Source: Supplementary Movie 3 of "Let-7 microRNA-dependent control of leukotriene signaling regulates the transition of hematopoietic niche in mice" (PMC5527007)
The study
The authors delete Drosha, an enzyme needed to make microRNAs, in the vascular endothelium of mouse embryos (Drosha fl/fl; Cdh5-Cre+, called cKO). They test what this does to the formation of blood stem and progenitor cells and to their move to the fetal liver.

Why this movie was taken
It is part of a check of heart and circulation, and is the control for a matching cKO movie. It films the yolk sac of an embryonic day 11.5 control (Ctr) embryo. Ctr in this paper means wild type (Drosha fl/+ or fl/fl without Cre) or heterozygous (Drosha fl/+; Cdh5-Cre+); which one was filmed is not stated. It is a single colour view with no fluorescent marker mentioned; the imaging method is not stated. There is no printed clock, label or scale bar, and the frame interval is not given. About half of the 904 frames are repeats.

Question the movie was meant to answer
Is there blood flow in the yolk sac vessels of a control embryo at this stage, and what does it look like?

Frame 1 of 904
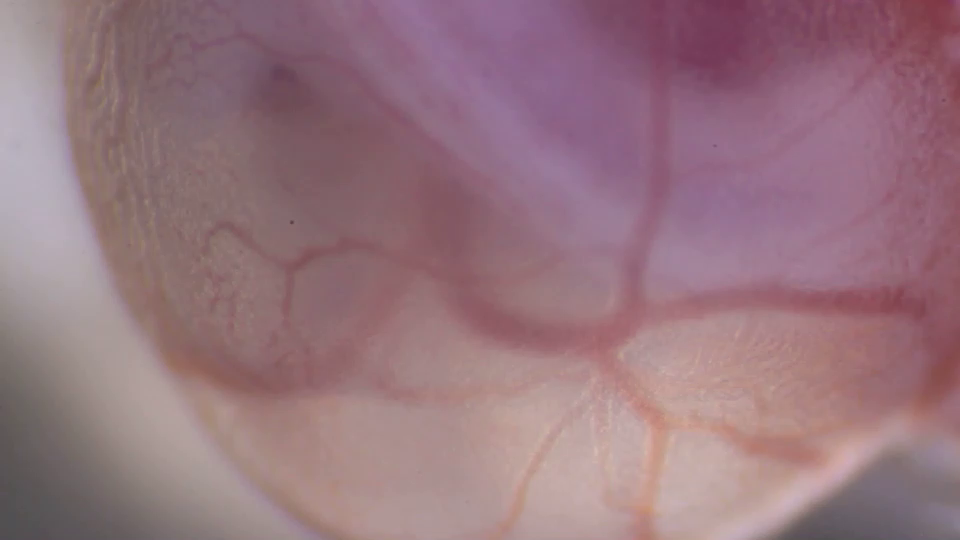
The yolk sac of this control embryo carries a remodelled, blood-filled vascular tree: wide trunks meet at a junction and taper through forks into fine, winding twigs. Haemoglobin in the erythrocytes probably supplies the contrast, so the vessels trace where blood lies. The embryo shows through the membrane as a dense, out-of-focus mass; its blood-rich deep patches could be heart or liver, but I can't identify them here.

The yolk sac wall pairs an outer visceral endoderm, which absorbs and processes nutrients, with mesoderm containing endothelium and blood. From other work, the embryonic heart drives blood out through the vitelline artery, across the capillary network and back by the vitelline vein. At E11.5 most circulating cells are still nucleated primitive erythrocytes. Flow itself helps turn the early honeycomb plexus into such a hierarchy, so these calibre differences suggest that this sac has been perfused.

The study deletes Drosha in endothelium, stopping most microRNA processing there. Because circulation both supports blood stem cell formation and carries progenitors to the fetal liver, failed flow could mimic a direct blood defect. This control sets the baseline. The vessels are filled and continuous, with no obvious haemorrhage, but one still frame can't show whether blood is moving, or which trunk is artery or vein.

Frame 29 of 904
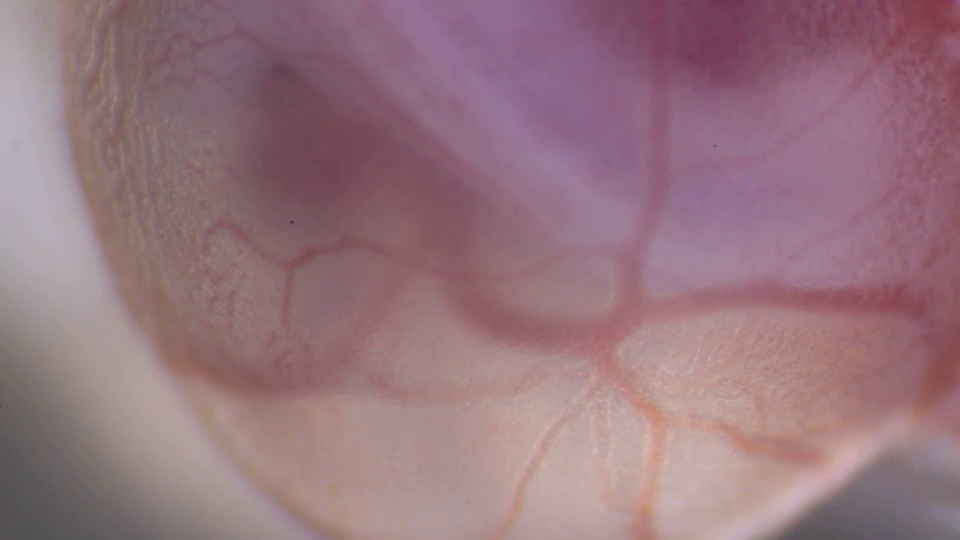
The embryo's heart is probably beating beneath the yolk sac, and here one chamber refills with blood while blood in the sac's vessels drifts back toward their junction. The chamber starts pale, darkens mainly through the middle of the interval and is nearly full by the end, as a relaxing ventricle would. A focus shift is unlikely to explain it, because nearby yolk sac vessels stay about as sharp. A neighbouring patch loses contrast as the chamber darkens around it, but does not itself pale, so it isn't seen giving up its blood.

This sharpens my first note: the changing region behaves like heart rather than liver, which would not fill like this. The deep patch farther into the embryo stays dark, so its identity remains open.

Blood does move in the yolk sac. Fine grain, probably packed erythrocytes, slides along several branches toward the junction, while bare membrane stays still. The junction and curved trunk pale gradually, as vessels giving up stored blood would. One fine branch instead carries grain away from the junction, toward the large vessel at the sac's edge. Which vessels are arteries is still open.

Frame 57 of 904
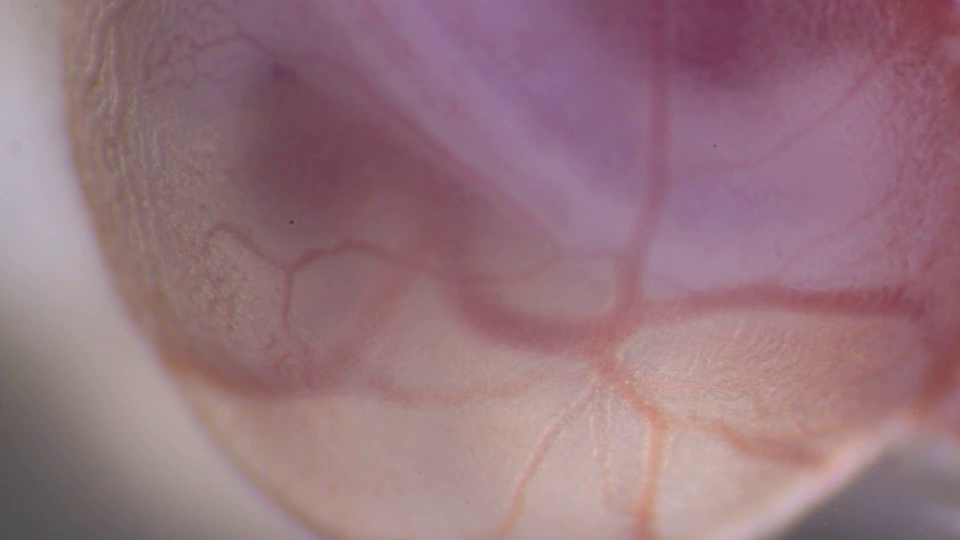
The chamber that refilled earlier now stays full, so the heart is probably in a relaxed, filled phase between contractions. Its blood-rich area deepens only slightly, as a ventricle would while topping up slowly, and no emptying occurs. The neighbouring patch stays diffuse. A long filled pause would fit a slowed pacemaker, perhaps because the embryo has cooled outside the uterus, but with no frame interval I can't give a rate. Only a later paling and refilling would confirm a repeating beat.

The yolk sac vessels keep blood moving through this pause. Grain in the trunks and in the branch below the junction still drifts toward the junction, more slowly than during filling in that branch, and grain in the curved trunk drifts from the junction toward the embryo. The fine branch to the sac's edge still carries blood away from the junction, also slowing. The junction continues to pale a little, with no visible change in calibre. This slow run-down fits compliant vessels discharging stored blood between beats, but a vein draining toward the heart would look similar.

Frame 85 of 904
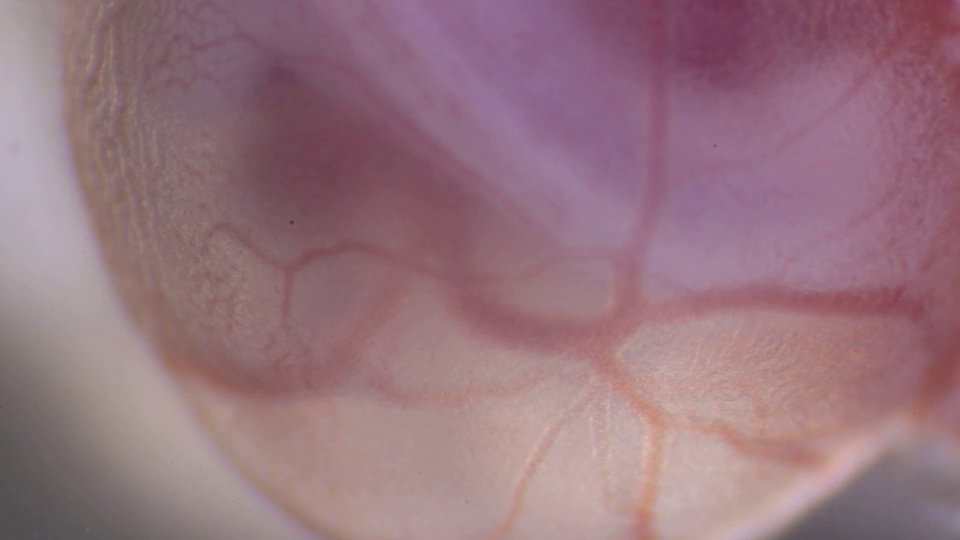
The embryo shows no new contraction here: the presumed heart chamber stays blood-filled, with the same outline and about the same depth. A long relaxed phase of a slow heartbeat would explain this, since the full state has already lasted longer than the filling that produced it. With no emptying yet seen, I can't confirm a repeating beat.

Blood in the yolk sac is still moving, though slowly. Grain in the branch below the junction and in the two trunks opposite the curved one creeps toward the junction, while bare membrane beside them stays still. The fine branch to the sac's edge carries grain the other way, away from the junction, now at its slowest so far. The junction has almost stopped paling, so stored blood is nearly run down. These decaying movements fit pressure falling through a long pause between contractions.

The vessels remain open and filled, and neither the trunks nor their branches narrow, swell or leak. Their direction of travel is now visible in these branches, but I can't yet tie it to artery or vein without seeing what a heartbeat does to it.

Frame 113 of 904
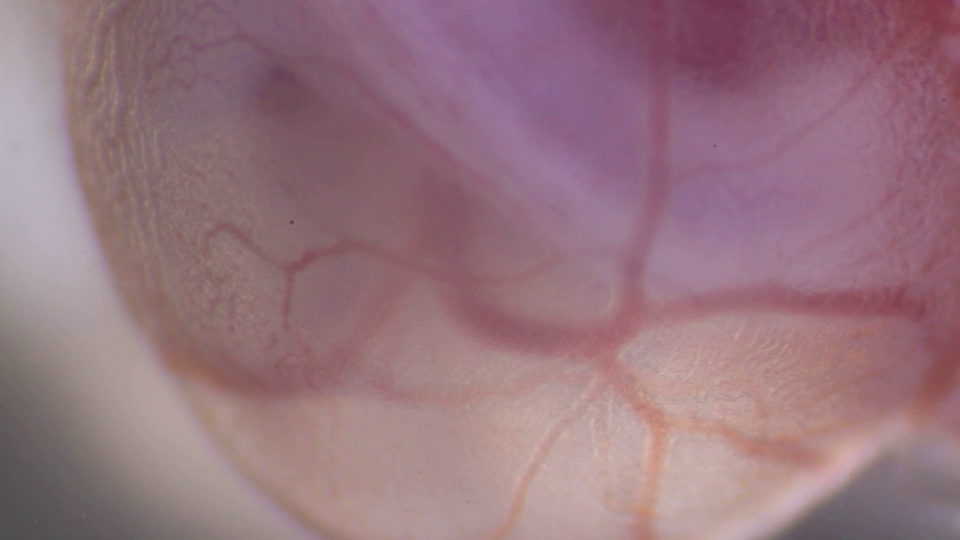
The embryo's heart now contracts in sequence. A small dark spot at the presumed ventricle's edge, probably atrium or inflow tract, loses its blood abruptly, and the ventricle deepens in the same moment. Only then does the ventricle empty, quickly, staying pale to the end while the spot darkens again. Atrial contraction topping up the ventricle before a conducted ventricular beat explains this order well, though the chamber names are inferred.

The yolk sac receives that beat. As the ventricle empties, the junction and curved trunk darken, and blood content across the curved trunk rises by about a fifth with little change in width. Grain in the other trunks and branches reverses and shoots outward from the junction, starting with the atrial beat and surging as the ventricle ejects. That timing fits an arterial pulse arriving through the curved trunk, although regurgitation into a vein could also push blood outward. Grain in the fine branch to the sac's edge does something different: it briefly reverses with the atrial beat, then runs on toward the edge. That resembles a vein.

The neighbouring patch sharpens as the ventricle pales around it, but does not itself gain blood visibly. The membrane barely moves, so tissue shift can't explain the surge.

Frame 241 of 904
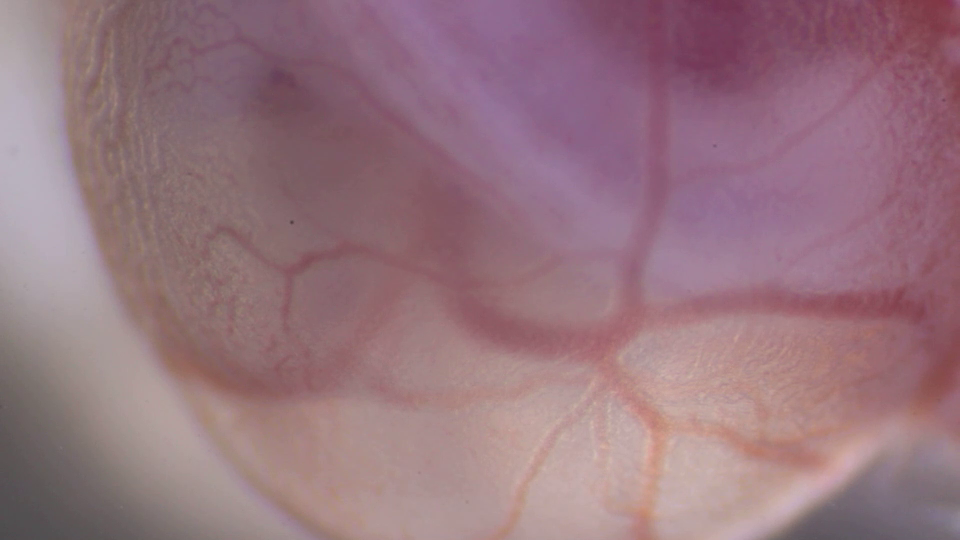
The embryo's heart completes one more full beat, in the same order as before. The presumed ventricle fills soon after the interval begins, stays full and deepens slowly. Then the edge spot suddenly loses its blood as the ventricle deepens once more, and the ventricle empties. This repeat strengthens the reading of an atrium that contracts first. The neighbouring patch again blurs and sharpens with the ventricle's contrast, without visibly gaining blood as the ventricle empties.

The yolk sac shows a complete to-and-fro cycle. The outward surge from the last ejection dies away, then grain in the branch below the junction and in the two trunks opposite the curved one turns back, fast at first and slower later. The next ejection drives it outward again and darkens the junction. Compliant arteries that fill with each beat and recoil during a long diastole could do this, with some blood running backward toward a slow heart. The fine branch to the sac's edge carries grain away from the junction through nearly the whole cycle and reverses only around the atrial beat, which again looks venous.

The heart returns to nearly the same pale state, and the sac shows no pooling, collapse or haemorrhage.

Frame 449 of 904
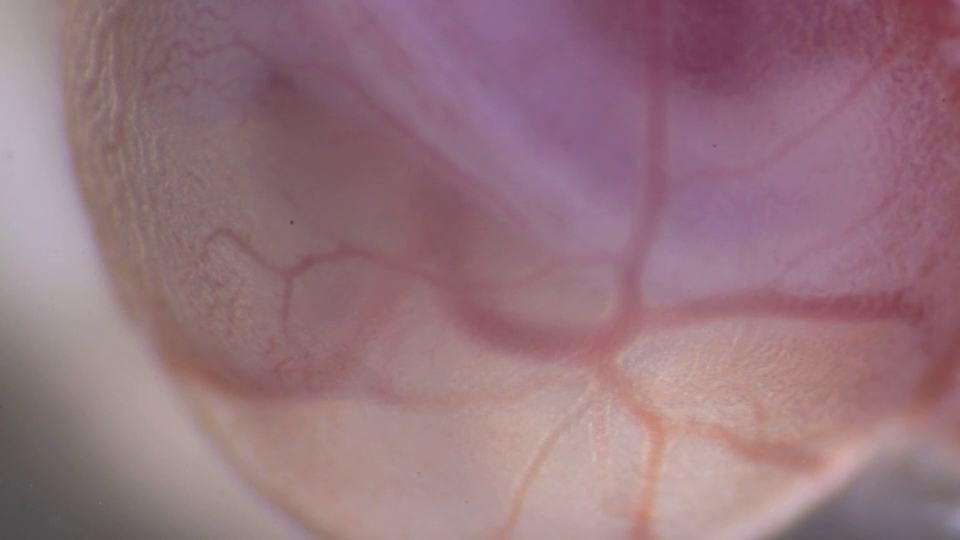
The embryo's heart completes two more beats in the same pattern. The presumed ventricle fills quickly, deepens slowly through a long full phase, darkens briefly as the edge spot fades, then empties. The two emptyings fall about 112 frames apart, and each full phase takes roughly three quarters of that, so the rhythm is regular, though with no frame interval I can't give a rate.

Fast early filling, slow topping up and a final atrial push are the three phases expected of a ventricle with a long diastole, probably because the embryo is cool. The neighbouring patch blurs and sharpens as the ventricle darkens and pales beside it, so it need not be a partner chamber.

The yolk sac answers each beat. The junction and curved trunk darken with each ejection and pale during filling, and grain in the other trunks and branches goes outward with ejection and creeps back toward the junction in between. The branch to the sac's edge keeps carrying blood toward the edge, with a short reversal around each atrial beat. The vessels keep their visible calibre without leakage or pooling. Blood flow is therefore present and driven by the heart, but much of the movement in the pulsing tree is back and forth.

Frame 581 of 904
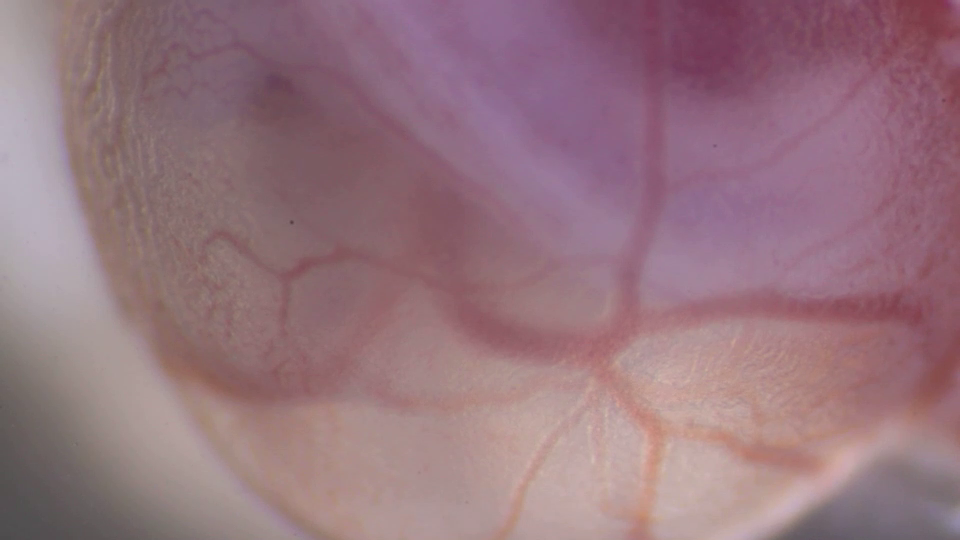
The embryo's heart completes one beat here and keeps its working state: the presumed ventricle swings between the same blood-poor and blood-rich extremes and ends about as pale as it began. It passes through an intermediate depth while filling and stays full for over half the interval. It then darkens briefly as the edge spot fades, and empties. This fits a ventricle that still receives its atrial push and ejects with no sign of weakening.

The yolk sac tree shows the matching pulse. Grain in its branches returns slowly toward the junction while the ventricle is full, then is thrown outward as it empties, and the junction and curved trunk gain blood. Backward movement between beats suggests that this circuit is not fully closed to reflux. In E9.0 mouse hearts, strong retrograde flow occurs alongside net forward flow [PMC7712379], and endocardial cushions that act as primitive valves later limit it. I can't see cushions here, so the cause remains a guess.

The trunks and twigs keep their visible calibre, without pooling or haemorrhage. The neighbouring patch becomes more distinct as the ventricle pales, probably because the contrast between them changes.

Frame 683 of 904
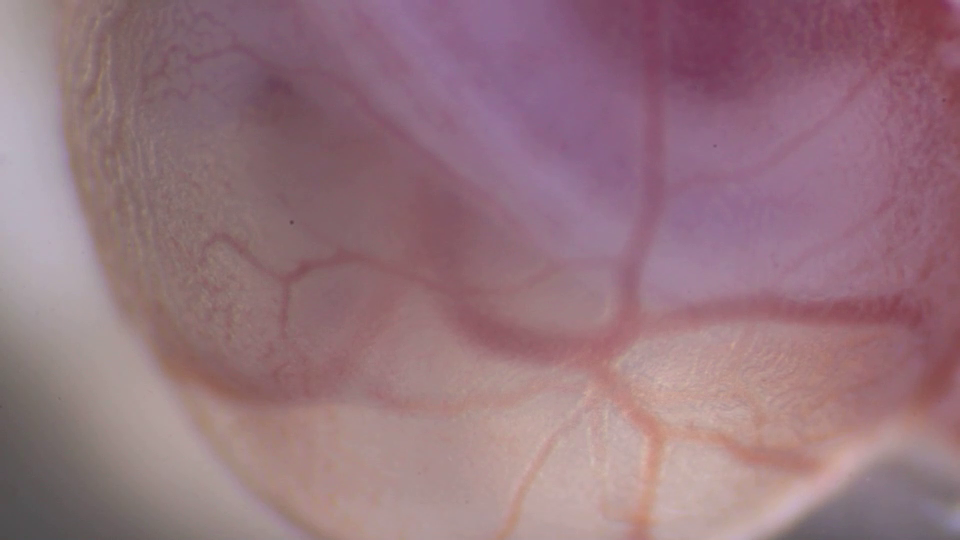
The embryo's presumed ventricle still fills and ejects fully in one further beat: it becomes blood-rich early, deepens a little through a long full phase, then empties abruptly near the end. It returns to almost the same pale state, with no visible loss of stroke or build-up of residual blood. This shape fits a relaxed chamber taking in most of its blood early, then a brief contraction spreading through coupled cardiomyocytes.

The small dark spot at the chamber's edge stays in place through most of the cycle, but fades just before ejection while the ventricle is darkest, then returns as the ventricle empties. That timing fits an atrium or inflow tract contracting first. Tissue moving over the spot could hide it, but would not readily explain the ventricle darkening at the same moment.

The yolk sac vessels stay filled and intact, and their blood follows the beat. Branches that had been returning grain slowly toward the junction send it outward as the ventricle ejects, and the junction and curved trunk darken. The branch leading to the sac's edge continues to carry grain toward that edge through the long full phase. Flow in this bed is therefore directly visible and paced by the heart.

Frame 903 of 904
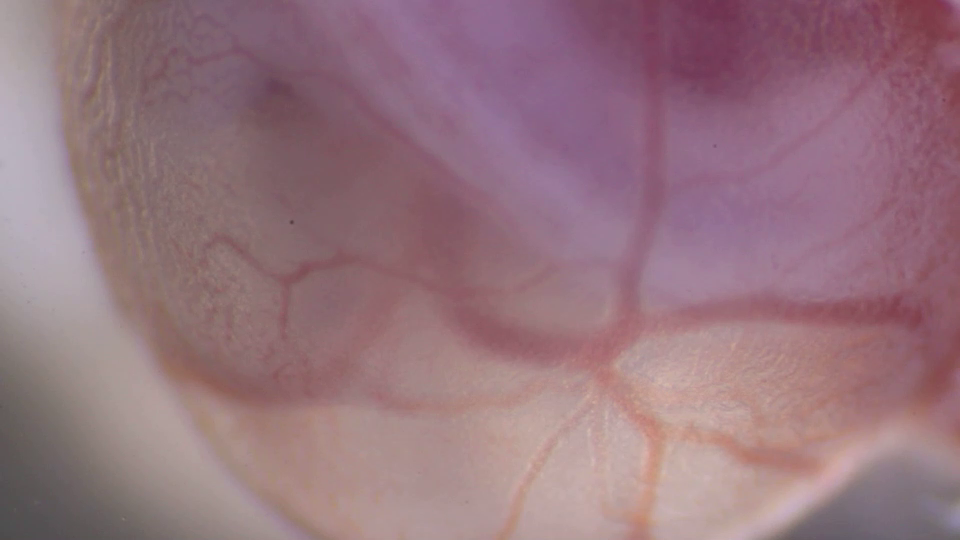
The control embryo's heart completes two more filling and emptying cycles, ending almost as blood-poor as it began. Each time, the presumed ventricle fills through an intermediate depth, deepens slowly while full, darkens suddenly as the edge spot fades, then loses its blood. The spot returns as the ventricle empties. Atrial contraction followed, after a conduction delay, by ventricular contraction explains the order best. The two emptyings fall about 104 frames apart, closer together than the earlier ones, so the pacemaker may be speeding up if frames are evenly spaced.

The yolk sac shows blood flow to the end. With each ejection the junction and curved trunk gain about a fifth or more in blood content, and grain in the branches is driven outward. Between ejections it slides back toward the junction. The edge-bound branch mainly carries grain the other way, with a brief reversal around the atrial beat. This pattern fits a pulsing arterial tree beside a draining vein, but arterial identity is inferred from timing alone.

The neighbouring patch again sharpens as the ventricle pales beside it. The vessels stay filled and intact, without pooling or haemorrhage, so this control circulation is still working when the recording stops.

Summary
The embryo's heart, seen blurred through the yolk sac, pumps in a slow, regular beat, and blood in the yolk sac vessels moves in time with it. Haemoglobin probably supplies the contrast, so the presumed ventricle darkens as it fills and pales as it ejects. It is pale at frames 1, 241, 581 and 903 and full at frame 57. Eight emptyings are half complete near frames 99, 221, 333, 445, 563, 677, 781 and 885, 104 to 122 frames apart. Each pale phase lasts roughly 30 frames and each full phase roughly 80 to 90. Before every emptying a small spot at the ventricle's edge loses its blood while the ventricle deepens, as an atrial contraction would cause. With every ejection the junction and curved trunk darken. Blood content across the curved trunk rises by about a fifth, with little change in width. Fine grain in several trunks and branches moves outward with ejection and drifts back toward the junction between beats. A neighbouring patch only changes contrast as the ventricle pales beside it; it does not visibly gain blood. The vessels stay continuous and filled, without pooling or haemorrhage.

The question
Yes: blood flows in this control yolk sac, and the heart paces it. Two signs agree, and both recur with the eight beats: a rise in blood content in the curved trunk and junction with each ejection (compare frames 85 and 113), and grain that slides along vessels while bare membrane stays still. The flow is pulsatile. In the tree around the junction it is strongly to-and-fro: fast outward during ejection, slow return during the long full phase. A fine branch leading to the vessel at the sac's edge differs. Grain there runs away from the junction for most of the cycle and reverses briefly around the atrial beat, as in a vein. The curved trunk is probably on the arterial side, since the tree fills during ventricular ejection, but reflux into a vein is not excluded. Real speed and net flow in the pulsing tree remain unknown, because frame interval and scale are missing and the fastest movement is too quick to follow reliably. This movie alone cannot say whether endothelial Drosha loss changes flow.

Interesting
1. The beat interval runs 122, 112, 112, 118, 114, 104 and 104 frames. The pacemaker could be speeding up, perhaps with warming. The shortening is clear in frames but uncertain in time, because repeated frames may be unevenly spread. Recording with timestamps at controlled temperatures would test it.

2. The spot at the ventricle's edge fades, and the ventricle darkens, about 10 frames before the midpoint of all eight emptyings. An atrium topping up the ventricle after a conduction delay explains both changes, and I am fairly confident of it. Tissue movement is a weaker alternative. Calcium or voltage imaging of both chambers, with optical coherence tomography of the walls, would test it.

3. Blood in the junction tree runs backward between beats. Recoil of compliant vessels, valves that are still immature, or a heart slowed outside the uterus could cause it. Strong retrograde flow with net forward flow is known in E9.0 mouse hearts [PMC7712379]. I am sure of the reversal, but not of its cause or the net flow. Doppler imaging or tracking of labelled erythrocytes at body temperature, with arterial and venous markers, would separate these.

